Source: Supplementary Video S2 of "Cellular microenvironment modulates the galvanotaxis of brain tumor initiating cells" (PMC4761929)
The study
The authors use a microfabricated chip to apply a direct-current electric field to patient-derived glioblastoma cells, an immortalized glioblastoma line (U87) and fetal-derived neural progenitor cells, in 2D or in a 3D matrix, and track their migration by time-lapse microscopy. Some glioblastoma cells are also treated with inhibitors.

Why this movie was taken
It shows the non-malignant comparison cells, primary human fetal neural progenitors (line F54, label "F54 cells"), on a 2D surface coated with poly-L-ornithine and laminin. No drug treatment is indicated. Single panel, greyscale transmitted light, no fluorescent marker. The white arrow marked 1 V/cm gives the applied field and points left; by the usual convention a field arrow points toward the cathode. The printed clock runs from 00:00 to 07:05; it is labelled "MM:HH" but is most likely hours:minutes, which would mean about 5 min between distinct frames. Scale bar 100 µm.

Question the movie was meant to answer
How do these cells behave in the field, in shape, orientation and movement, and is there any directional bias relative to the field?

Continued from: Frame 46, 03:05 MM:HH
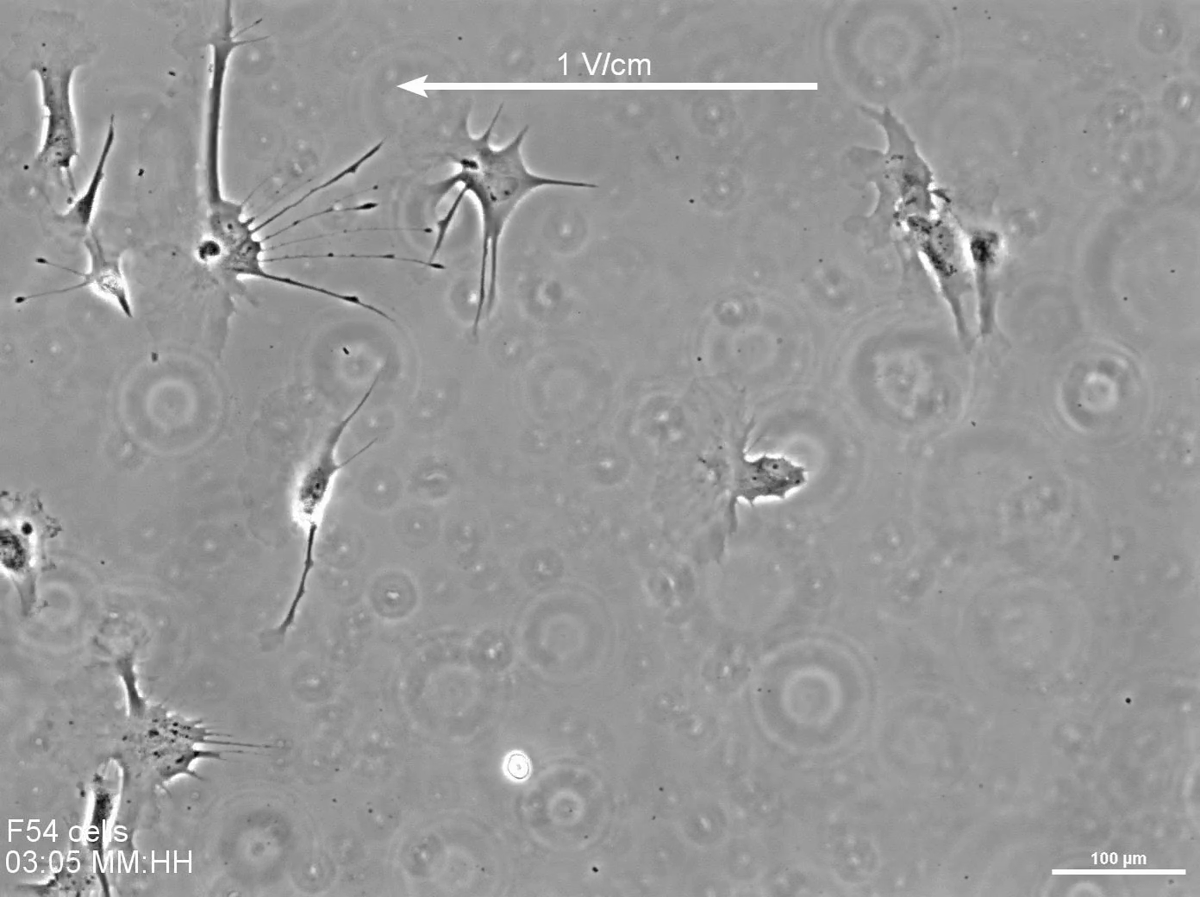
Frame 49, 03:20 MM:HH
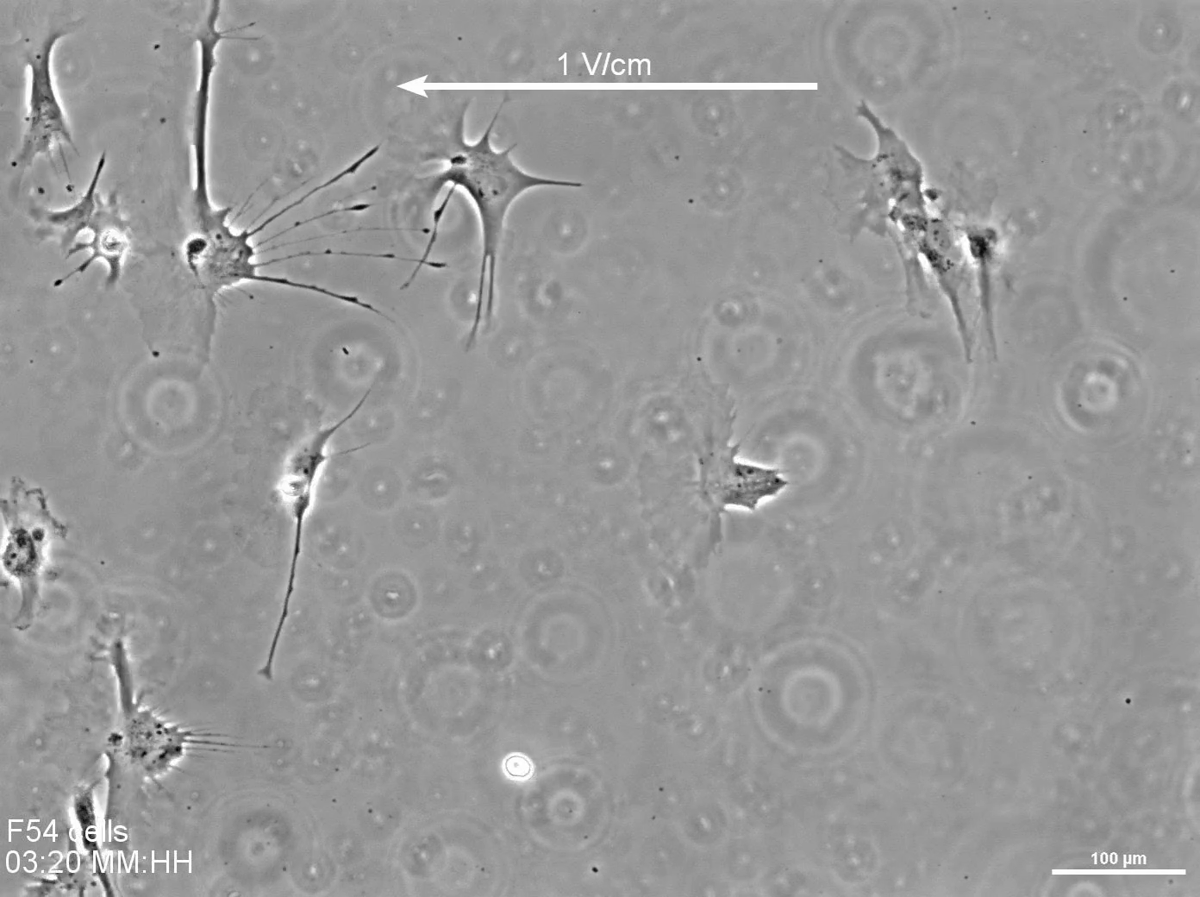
Progenitors with a broad cathodal front keep advancing, while the left-hand group's phase-bright cell loses its front and stops. Its two bulb-tipped cathodal strands shorten steadily as its body rounds and moves roughly 30 µm across the field toward the spindle cell. Probably the strands had little adhesion left, so cortical contraction and tension from its neighbour took over; early mitotic rounding is possible, but no division is seen. The adjoining spindle cell meanwhile spreads a new cathodal lamella.

The lower anode-side cell advances another 15–20 µm, near 1 µm/min, its fan-shaped lamella and tapering rear moving together. The largest and lower-left spread cells gain about 10 µm each while their spike tips hold.

The central cell divides its effort: its lower process grows steadily by about 30 µm, mostly across the field, while the rounded phase-bright body it has carried at its lower end since the start shifts within about 5 min onto its cathode-facing flank. Its persistence argues against a ruffle or bleb; probably it is a dead or poorly attached cell, or debris, moved over the surface of its host. The cell at the cathode-side edge still creeps anodally.

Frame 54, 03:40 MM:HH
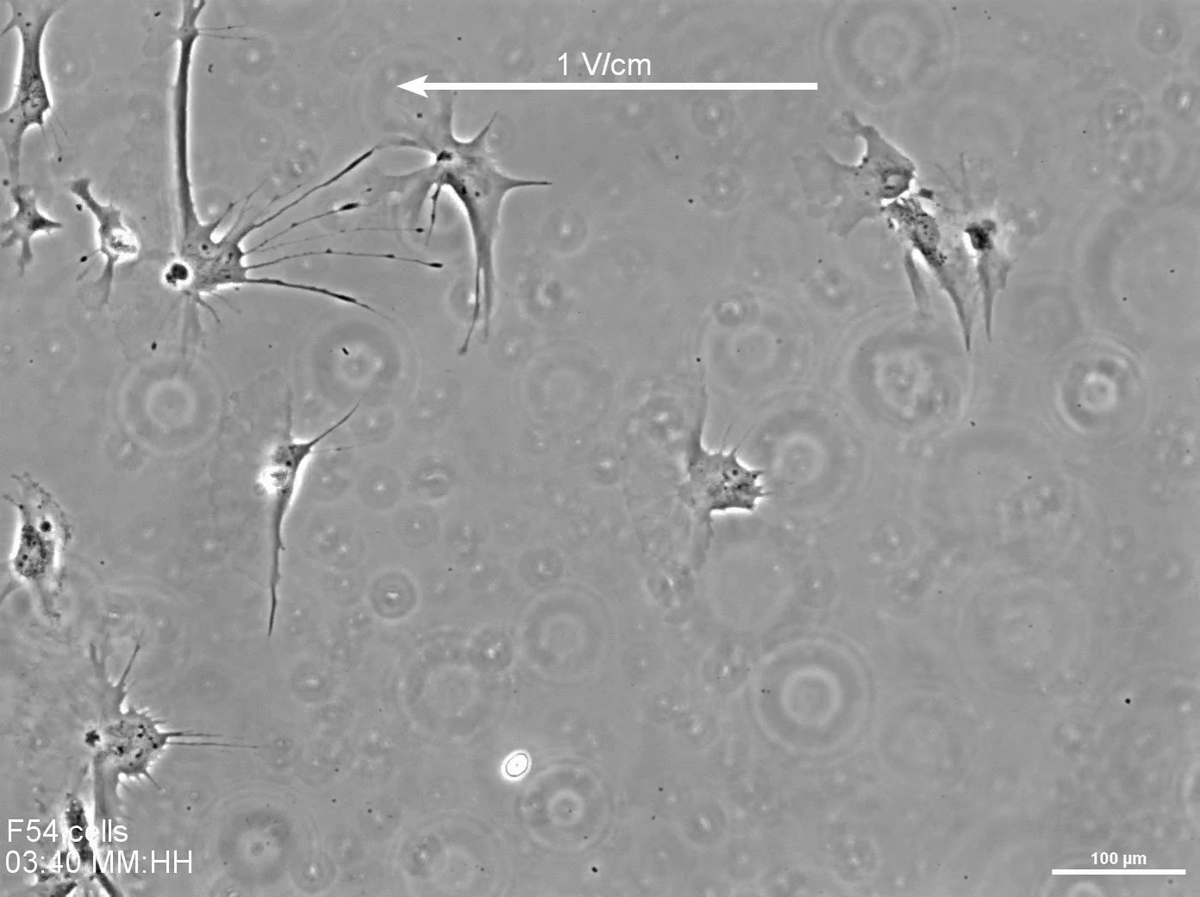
Contact between cells is giving way to independent cathodal travel. In the left-hand group, the spindle cell pulls about 25–30 µm toward the cathode, while the phase-bright cell barely moves. Their link breaks in the last 5 min, and the phase-bright cell elongates again instead of dividing, which weakens the mitotic-rounding idea. Probably the spindle cell's traction overcame their adhesion.

The upper neighbour now couples front and rear: its cathodal fan reaches the largest cell's spikes, its body advances about 10 µm and its anode-side process shortens about 25 µm. The central cell's lower process loses the length it had just gained, mostly in the last 10 min, while its body drifts about 15 µm cathodally, suggesting that extension across the field was exploratory.

The lower anode-side cell still advances about 15 µm, though its tapered rear becomes blunt and spiked. The largest cell also advances, withdrawing its lower lamella into fibres while most anode-side tips hold. The edge cell still creeps anodally.

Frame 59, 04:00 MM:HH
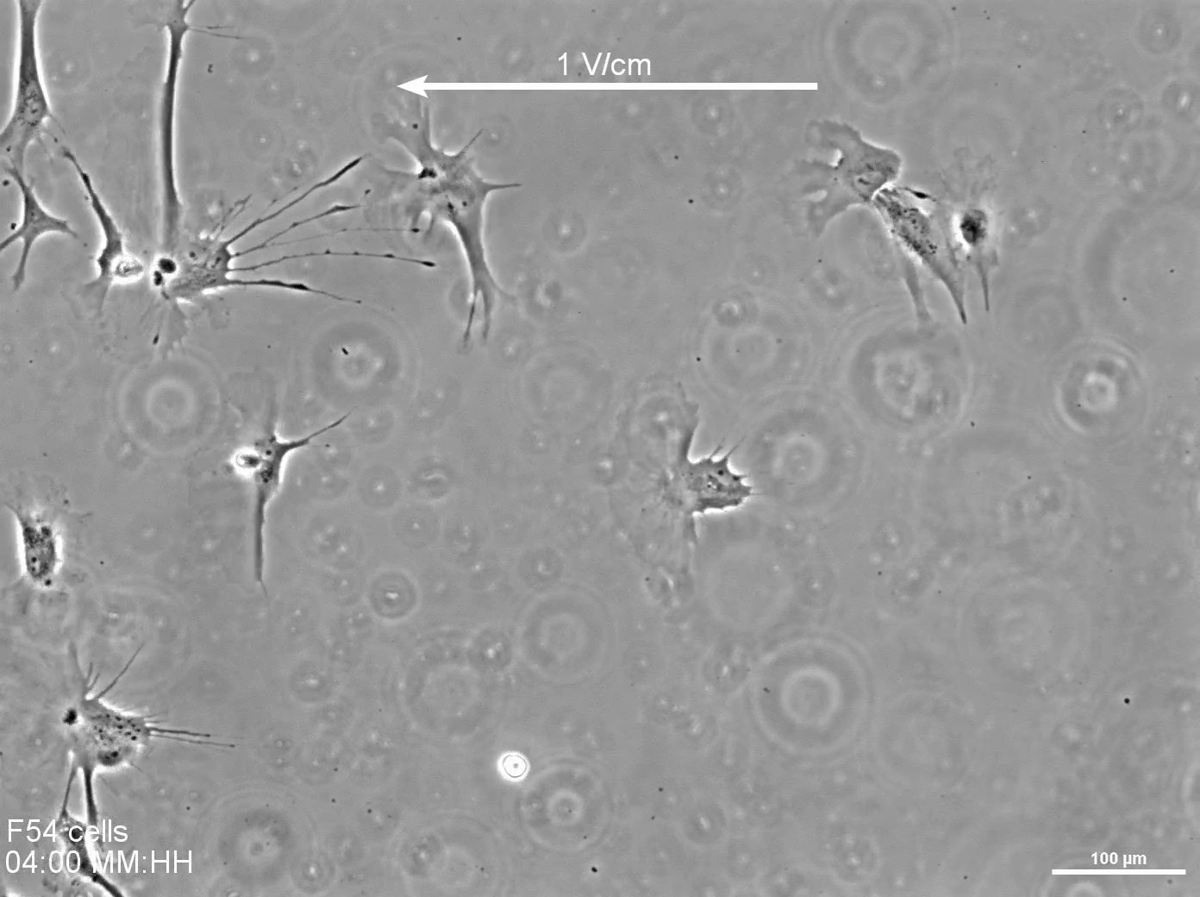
Attachments are giving way in more cells, so bodies and rears now move toward the cathode together. The central cell's lower process shortens gradually by about 35 µm while its body advances about 10–15 µm broadside, with the phase-bright body it carries riding about 18 µm on its cathodal flank. Its upper anode-side tip barely shifts, so adhesion release is local, probably with myosin pulling in the freed arm. The upper cluster, long the laggard, moves about 10–15 µm behind a lobed lamella and draws in its tails by roughly 20 µm. The lower-left spread cell's rear spikes, fixed until recently, slip by a similar distance.

The lower anode-side cell slows to about 10 µm in the 20 min despite a very broad lamella, so front area alone does not set speed.

In the left-hand group, the phase-bright cell moves mainly across the field as the largest cell comes up against it. In the last 5 min its upper process thins and lengthens sharply toward the neighbour above. Contact, possibly including tension from that neighbour, may be overriding the field locally. The edge cell, still creeping anodally, contracts.

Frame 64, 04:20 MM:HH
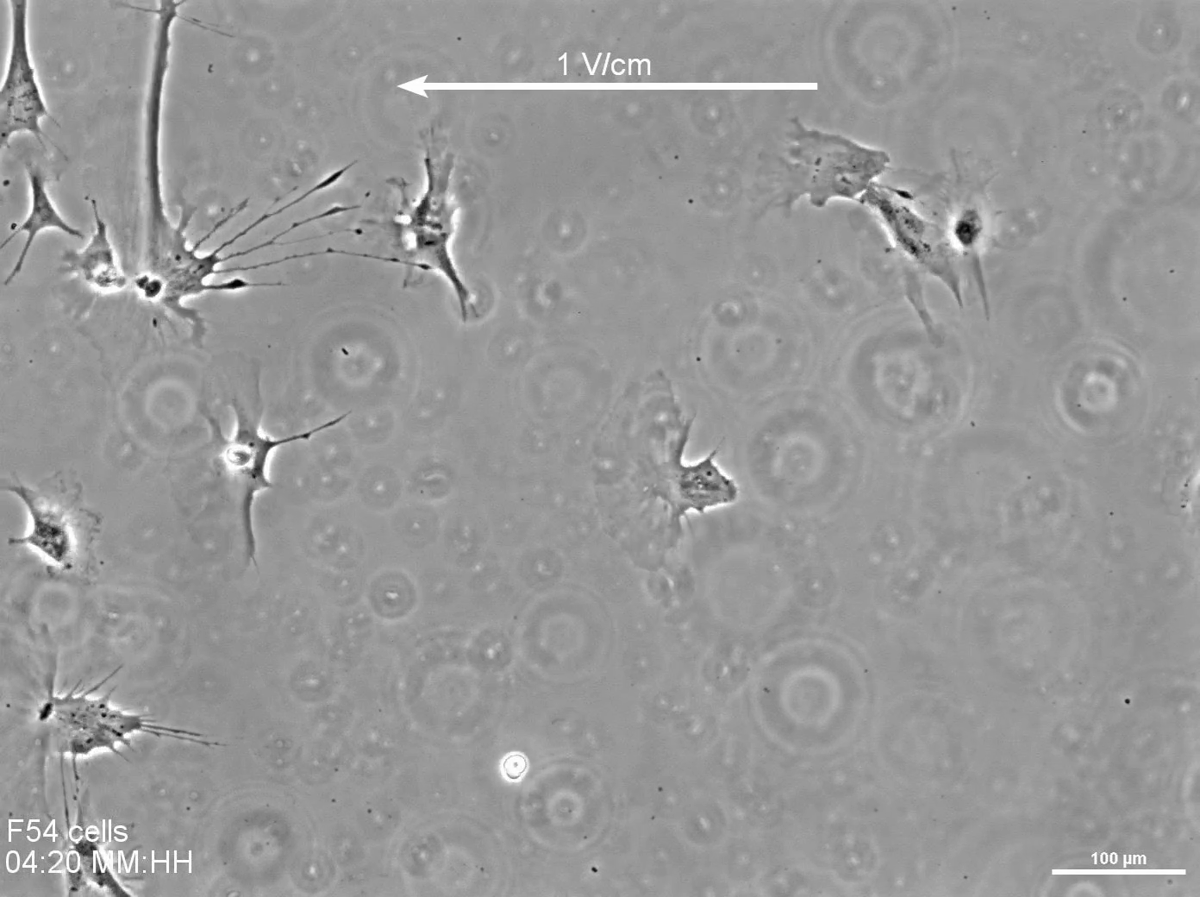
Releasing an attachment lets the left-hand group's phase-bright cell polarize again. Its stretched upper process loses the neighbour and shortens by about 50 µm, while a lobed lamella spreads cathodally and the body follows about 10 µm. This supports the suggestion that the link was holding it across the field.

The largest cell's lowest anode-side spike snaps back within about 5 min into a thick bulb, then shortens further. Its other long tips hold as the body advances 10–15 µm, so laminin adhesions still fail one by one.

The upper neighbour absorbs its anode-side process and contracts into a narrow, lumpy body about 15 µm nearer the cathode. The lumps face the cathode and are perhaps blebs or ruffles from high cortical tension.

The upper cluster's lobes merge into a sheet reaching about 20–25 µm farther cathodally while its rear gains only 10 µm: protrusion precedes traction. The lower-left spread cell advances about 20 µm, its lower link thinning to strands. The edge cell still spreads anodally.

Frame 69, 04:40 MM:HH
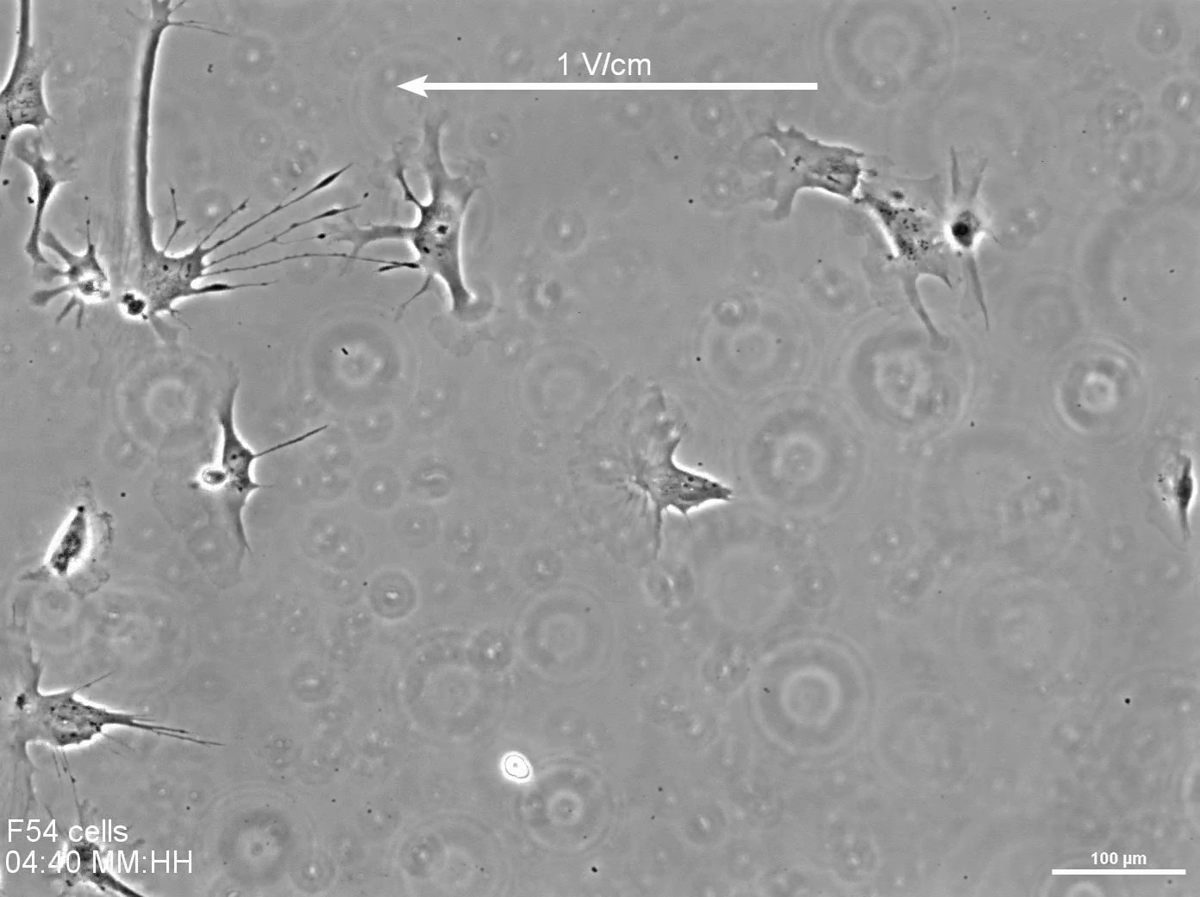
Reattachment is replacing contraction in the upper neighbour, which re-polarizes toward the cathode. Its lumps vanish within about 10 min as it spreads into a star and sends a broad process about 45 µm cathodally among the largest cell's spikes, while its body stays put. The quick reversal suggests a transient bout of blebbing or ruffling rather than damage.

In the central cell, the long-fixed anode-side tip finally slips about 20 µm, while the phase-bright body it carries moves a similar distance cathodally and its own body about 10–15 µm. The lower-left spread cell advances 15–20 µm as several rear spikes merge into a tapered tail whose tip holds.

The phase-bright cell moves 15–20 µm obliquely as its lamella splits into fingers, which the spindle cell's extending process now reaches. The lower anode-side cell keeps its slower pace, about 10–13 µm in 20 min, behind a thin ribbed lamella.

The cathode-side edge cell releases its cathodal processes within 5 min and moves 10–15 µm anodally behind an anode-facing lamella: a genuine exception. A newcomer enters from the anode side, moving cathodally.

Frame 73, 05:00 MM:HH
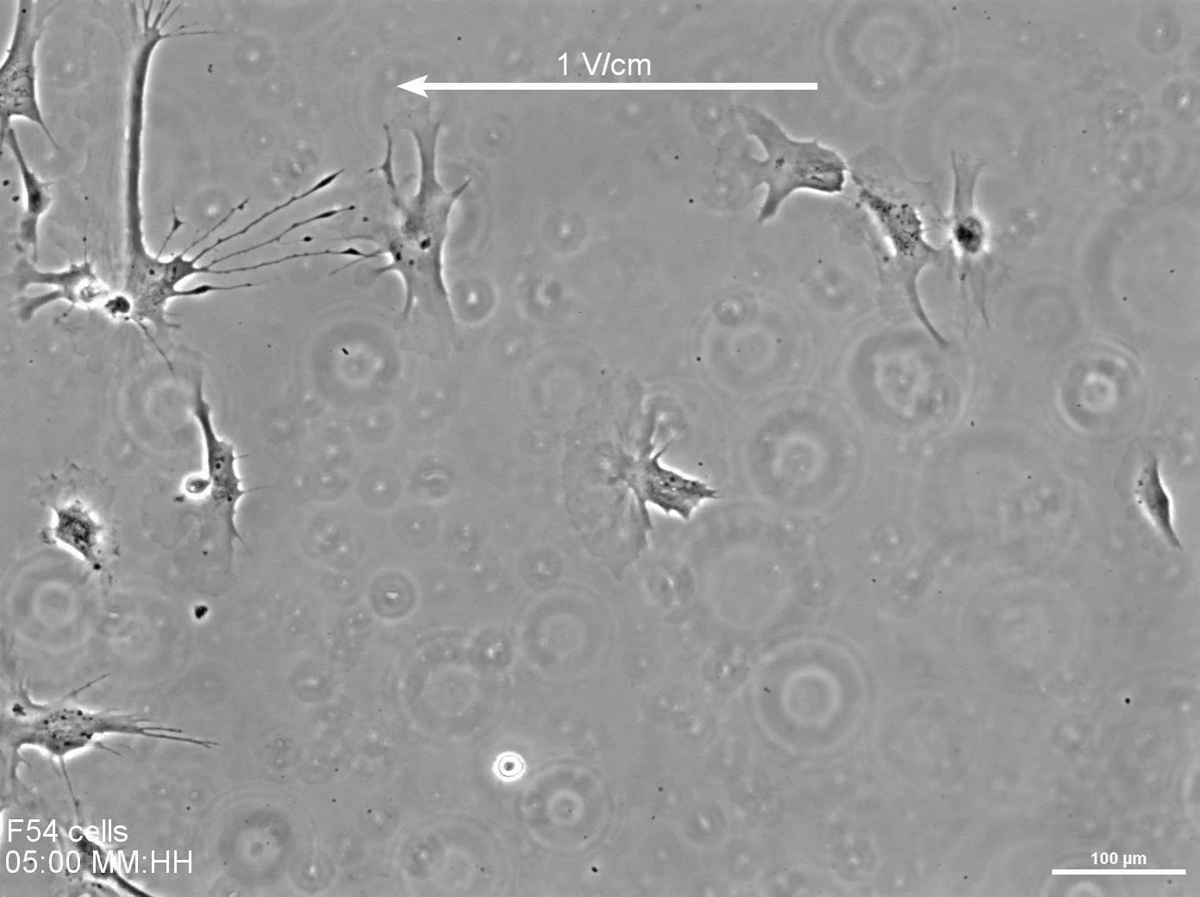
Rear release now completes front–rear coupling in the central cell. Its anode-side process, whose tip first slipped last interval, shortens steadily over the 20 min, losing some 45 µm to become a stub while the body advances about 15 µm. This is slower than the largest cell's earlier spike recoil and suggests progressive adhesion turnover with myosin pulling. The largest cell's longest spike also slips, by over 40 µm and mostly in the first 10 min; other tips largely hold.

The upper cluster loosens: its leading cell advances 10–15 µm behind a lobed lamella, narrowing its contact with the second cell, while the dark-centred third stays put. The lower anode-side cell gains about 10 µm at an unchanged slow pace as its cathodal fan becomes more strongly ribbed. The upper neighbour's body moves up behind its cathodal process, which collapses into short spikes in the last 5 min.

The edge cell edges less than 10 µm further anodally and then stalls as its lamella spreads in several directions: its exceptional polarity was not stable. The newcomer advances about 20 µm cathodally.

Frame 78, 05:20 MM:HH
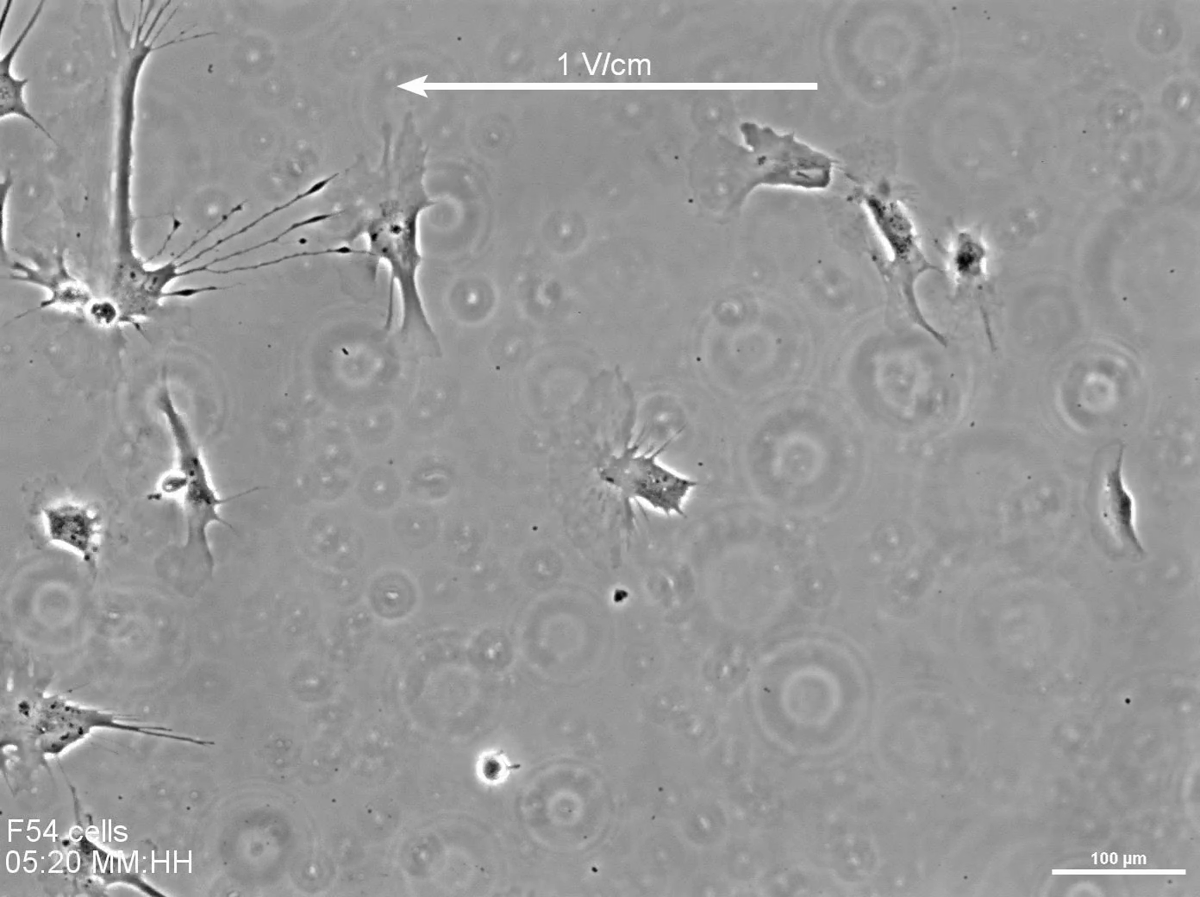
Cathodal polarity now appears in the newcomer as a compact crescent. Its slanted spindle bends behind a thin cathode-facing lamella and advances 25–30 µm, over 1 µm/min, broadside to the field. Probably actin assembly is biased along its flank, as suggested for the central cell, which itself gains about 15–20 µm while its upper tip swings roughly 25 µm cathodally.

The upper neighbour now couples fully: its body advances about 15–20 µm, its rear margin draws in further, and lamella fills the gap between its upper processes. The largest cell recoils its lower process by about 40 µm, half in the first 5 min, while most spike tips hold.

The upper cluster's leader spreads its lamella about 20 µm farther cathodally. The dark-centred cell instead withdraws its upper process and shifts about 15–20 µm across the field.

The isolated rounded cell, inert until now, darkens at its centre, puts out an anode-side spike within about 10 min and edges roughly 10 µm cathodally, opposite to a loose dark particle drifting past. Its bright halo remains, so it is still thick. First attachment is likely, but viability is uncertain.

